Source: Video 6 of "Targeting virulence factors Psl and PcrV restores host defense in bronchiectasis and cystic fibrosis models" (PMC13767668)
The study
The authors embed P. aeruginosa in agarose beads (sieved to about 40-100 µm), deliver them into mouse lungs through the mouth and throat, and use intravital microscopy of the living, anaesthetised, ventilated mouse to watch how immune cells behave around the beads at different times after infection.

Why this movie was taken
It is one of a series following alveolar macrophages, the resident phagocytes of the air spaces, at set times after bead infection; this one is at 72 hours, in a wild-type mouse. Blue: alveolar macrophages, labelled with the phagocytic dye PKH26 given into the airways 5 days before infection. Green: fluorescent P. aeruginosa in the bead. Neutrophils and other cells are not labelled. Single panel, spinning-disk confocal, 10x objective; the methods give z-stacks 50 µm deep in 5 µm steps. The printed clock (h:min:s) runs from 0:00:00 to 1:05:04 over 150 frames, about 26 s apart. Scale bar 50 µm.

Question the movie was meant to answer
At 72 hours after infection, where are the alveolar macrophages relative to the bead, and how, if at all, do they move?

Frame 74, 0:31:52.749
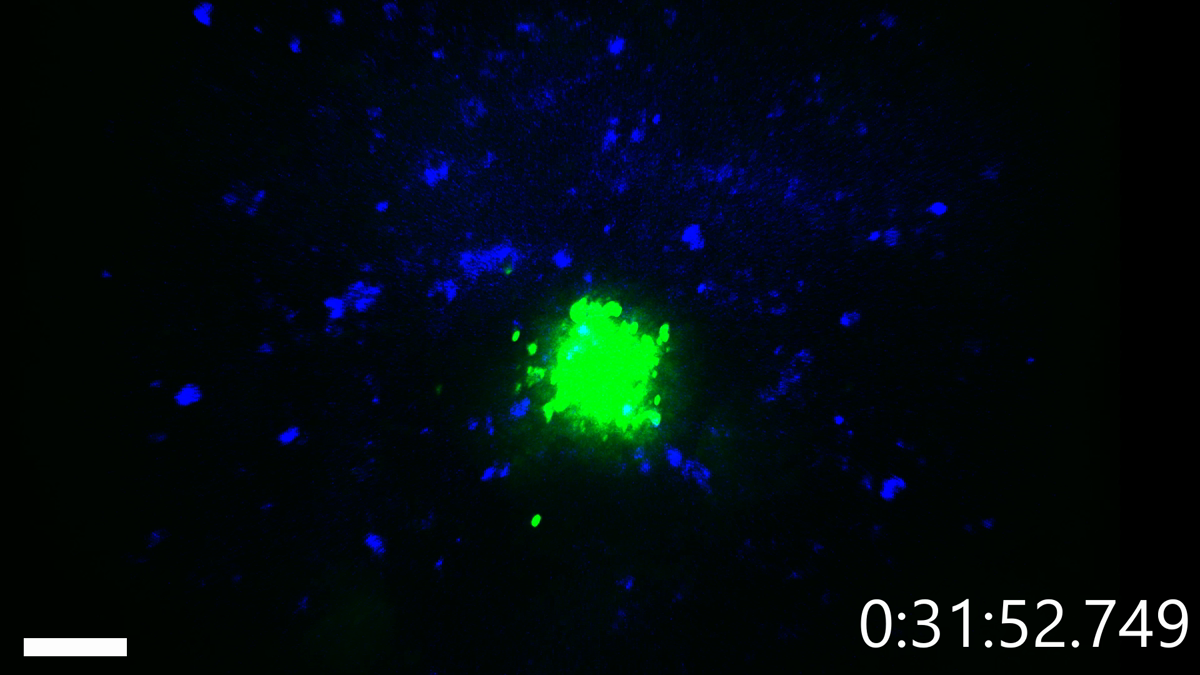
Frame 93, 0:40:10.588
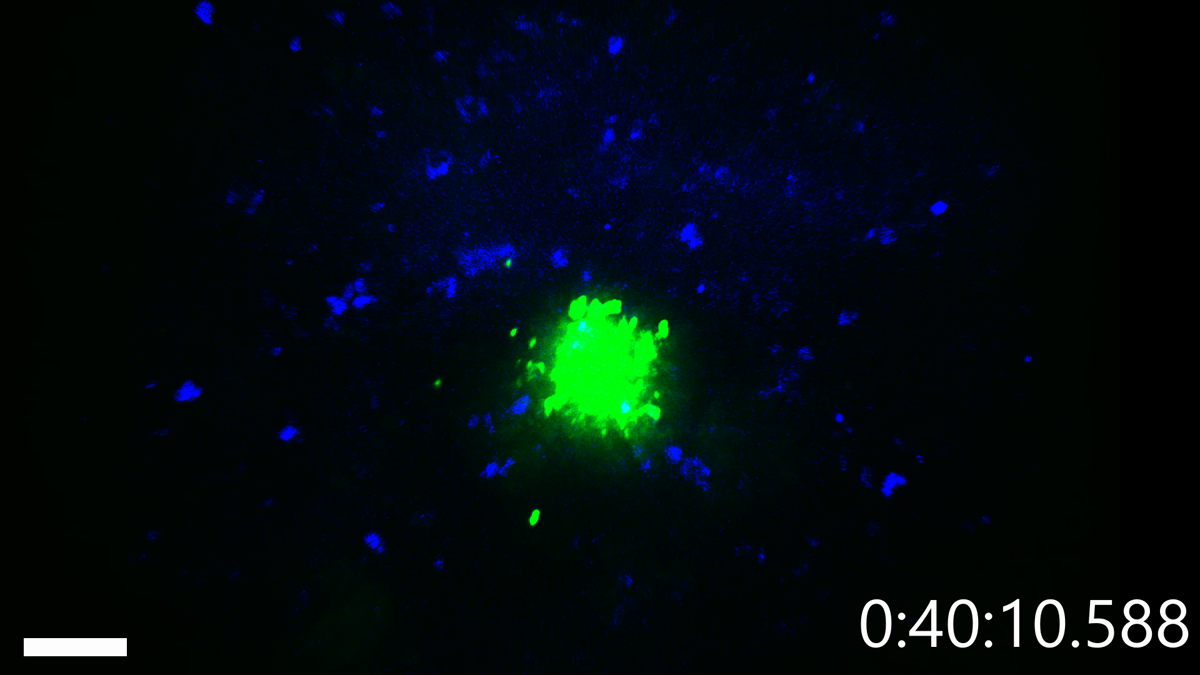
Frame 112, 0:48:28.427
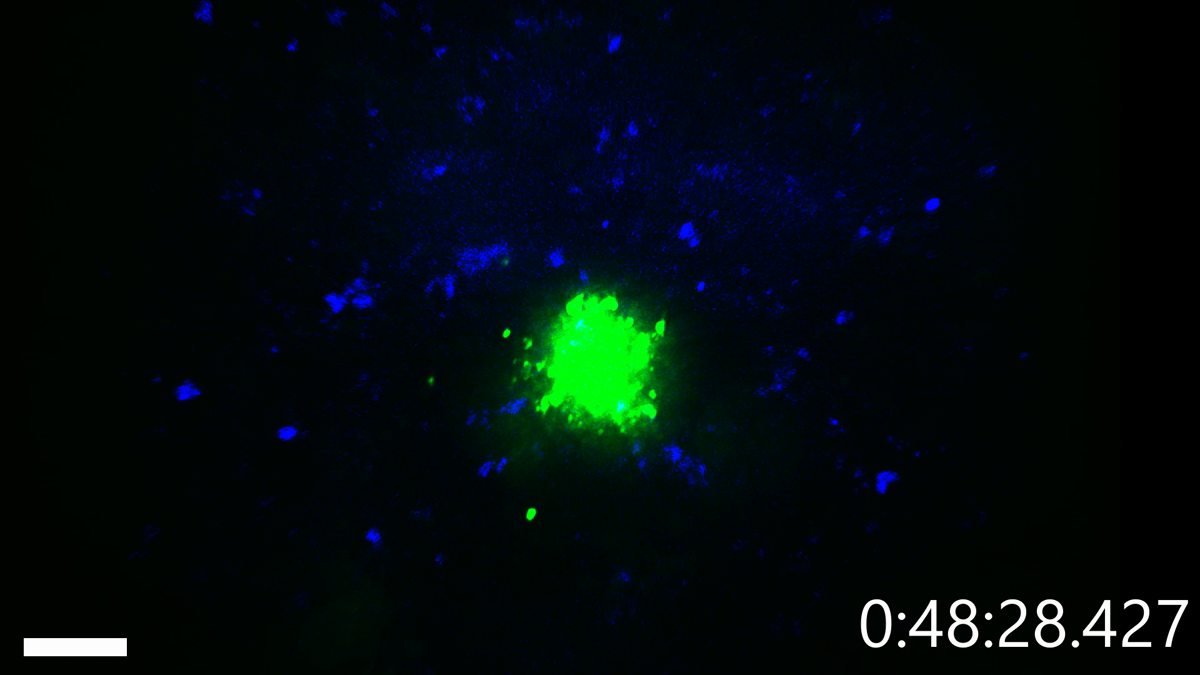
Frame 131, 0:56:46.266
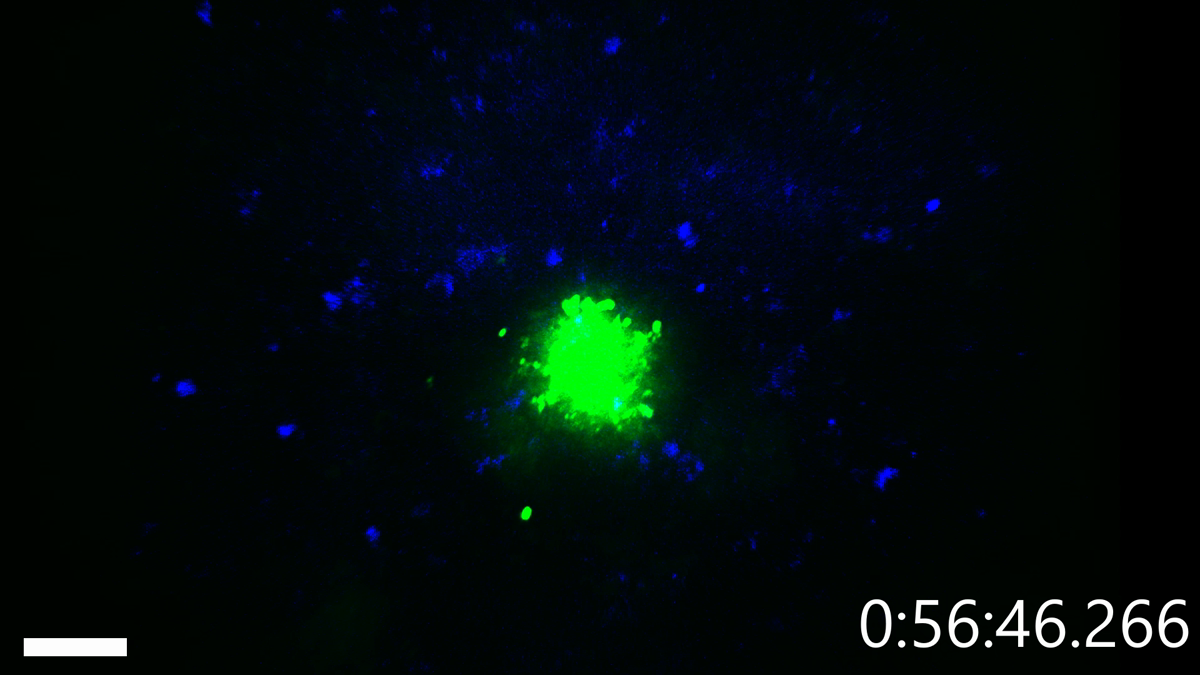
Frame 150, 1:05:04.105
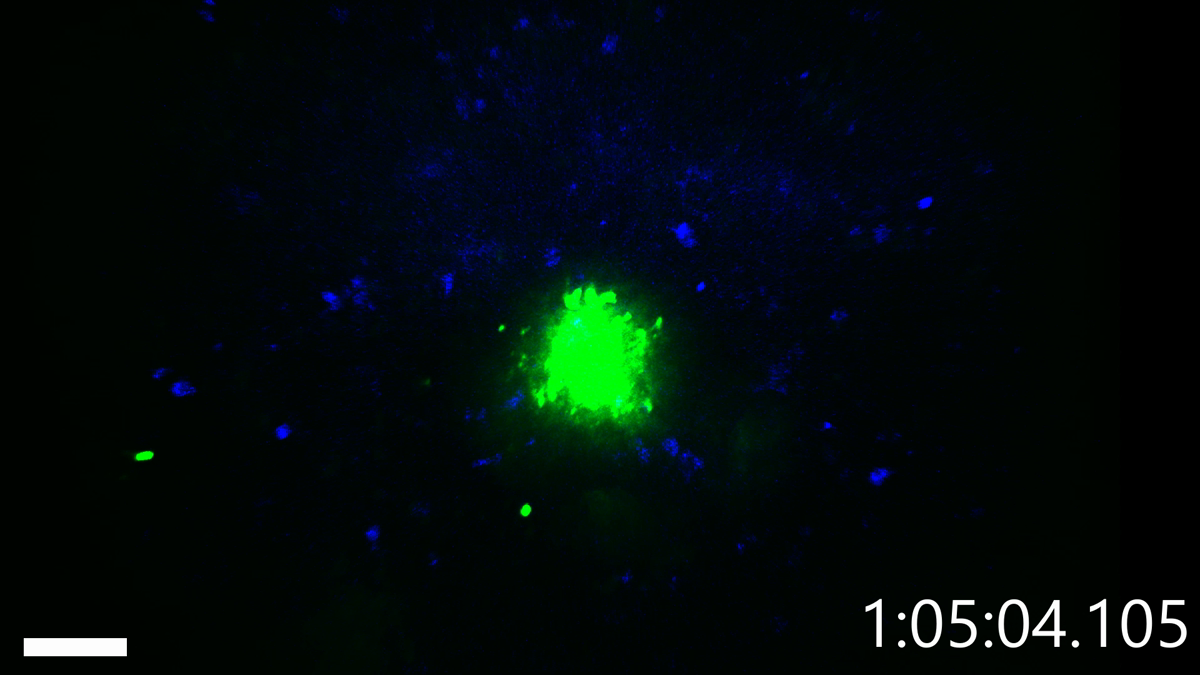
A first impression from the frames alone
A compact bacterial body appears abruptly far from the bead and then stays put. Seen: no bacterial signal at this site at 0:59; an elongated body about 9 µm long is there at 1:01 and remains to 1:05 with a few µm of drift and slight changes in apparent length and tilt. A small PKH26 fragment beside the nearest macrophage becomes distinct at about the same time. No track links it to the bead. Inference: arrival followed by arrest would fit bacteria carried by an unlabelled phagocyte (a neutrophil crawling or lodging), or a detached cluster moved in airway fluid and caught. A local change of depth would also explain the paired appearance, and is perhaps the simplest reading. If it is transport, it would be a route by which bacteria held in a bead reach distant alveoli.

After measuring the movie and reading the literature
A bacterial clump appears far from the bead
Once in a one-hour movie of an infected mouse lung, a bright green clump, probably bacteria, appears between two consecutive images about 200 µm from the bead and stays, but the movie cannot show whether it travelled there or came into view from another depth.

The deciding test could not be run. Only the individual z-planes would show whether this clump was already there at another depth, and the movie is flattened.

Three days after beads packed with green P. aeruginosa were placed in a mouse lung, the bead in this movie has a few small green satellites close by and, for an hour, nothing as bright further away. Then one green body appears 195 µm from the bead's edge and stays to the end.

That observation holds, as one event in one of six movies. The site is at background (smoothed maximum 5.1-5.9) in frames 131-140 and saturated at 141. The 150 frames contain 66 distinct images, so the body is seen in five, and its arrival is timed to about a minute. It measures about 7.5-10 by 5 µm, like a satellite beside the bead, and drifts 4 µm in four minutes, somewhat more than the tissue's own jitter of up to 1.7 µm. A strict detector finds this event and no other in 65 transitions.

Its meaning is open. At the same image a scrap of macrophage dye near the closest macrophage doubled in area against bleaching, the local blue pattern changed more than usual, and haze right of the bead began to rise. This fits a local shift of depth, inflation or fluid. But several measurements speak against it. No glow preceded the body, although a faint tail is recorded afterwards. The macrophage 42 µm away kept its downward trend. Haze below the bead rose only after the arrival. An equal drop in the local blue pattern at frame 148 brought no new body.

True transport, by fluid or by an unlabelled cell, therefore remains possible. Nothing favours a neutrophil in particular. None of five companion movies shows a comparable arrival, though crowding and glare weaken that search. At 24 h one isolated green body stays put among labelled neutrophils, and at 72 h none was found far from the bead. Fluorescent debris cannot be excluded, because identity rests on the green channel alone.

The paper reports minimal release by day 3 and microcolonies spreading by day 7, and does not mention this event in the parts read. Its main figures were not available. The nearest outside work opened shows P. aeruginosa with neutrophil fragments in lung vessels hours after infection, not delivery to distant alveoli.

I put depth or tissue shift at about 43%, transport at 38% and a foreign object at 15%. It is filed as an artefact because coming into view and foreign matter together outweigh transport, not because an artefact was proved.

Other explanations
1. Real transport into the field, about 38%: a detached cluster moved by alveolar or airway fluid, or carried by an unlabelled phagocyte. For: no prior glow, about 4 µm of drift beyond tissue jitter, a swivelling tail, 1 such jump in 65 transitions. In S7 linked bodies shift a median 4.5 µm (maximum 33) relative to the group, but this linking was not checked by eye and errors inflate it. Against: no track, no donor site, 1 event, 0 of 5 other movies. Test needed for the phagocyte version: labelled neutrophils in the same field; not available here. In the nearest substitutes, one isolated green body in S10 (24 h) stays in place beside neutrophils through the movie, and in S11 (72 h) no isolated body was found beyond about 90 µm from the bead in 10 sampled images. Nothing supports a neutrophil in particular.

2. A non-bacterial green object (autofluorescent debris, or a particle under the window), about 15%. For: identity rests on the green channel alone. Against: size like a satellite's, and it stays within 4 µm. Test needed, another emission band or stain, is not available.

3. Encoding or splice fault, about 3%. Images are repeated 2-3 times, but the body persists through five distinct images with changing shape.

4. GFP switching on in place, about 1%: dark to saturated in one image interval.

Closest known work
Nearest opened: PMC13767668 (source). Same model; reports microcolonies spreading from beads by day 7 and minimal release by day 3. Left as new: one abrupt appearance at 72 h about 200 µm away, whose cause is untested.

PMC13419584 (passages opened): intravital imaging of GFP P. aeruginosa associated with neutrophil-derived cytoplasts in lung microvessels 5 h after bacteria. Same: motile phagocyte remnants with bacteria in living mouse lung. Differs: planktonic bacteria, LPS-inflamed lung, hours not days; no delivery to a distant site in the passages read.

Not opened (search entry only): PMC4474835, spread of P. aeruginosa from lung to blood; PMC5394317, aggregates in alginate beads in vitro.

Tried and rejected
Splice or repeated frames: repeats exist but do not create the body. Whole-field jump: correlation at the arrival (0.913) is ordinary for the last 12 transitions (0.901-0.939), shifts under 2 px. Gradual focus entry: no ramp in the site signal. A track to the site: no moving green body found in preceding images. Carriage by neutrophils in labelled movies: not seen in one S10 crop, nor, for distant bodies, in S11 samples. The PKH26 fragment as a new arrival: rejected, present at frame 1. Haze below the bead as a cause: wrong order, it rises after the arrival. One script failed and was rerun. Not possible: z-planes, neutrophil label in the same field, main figures.

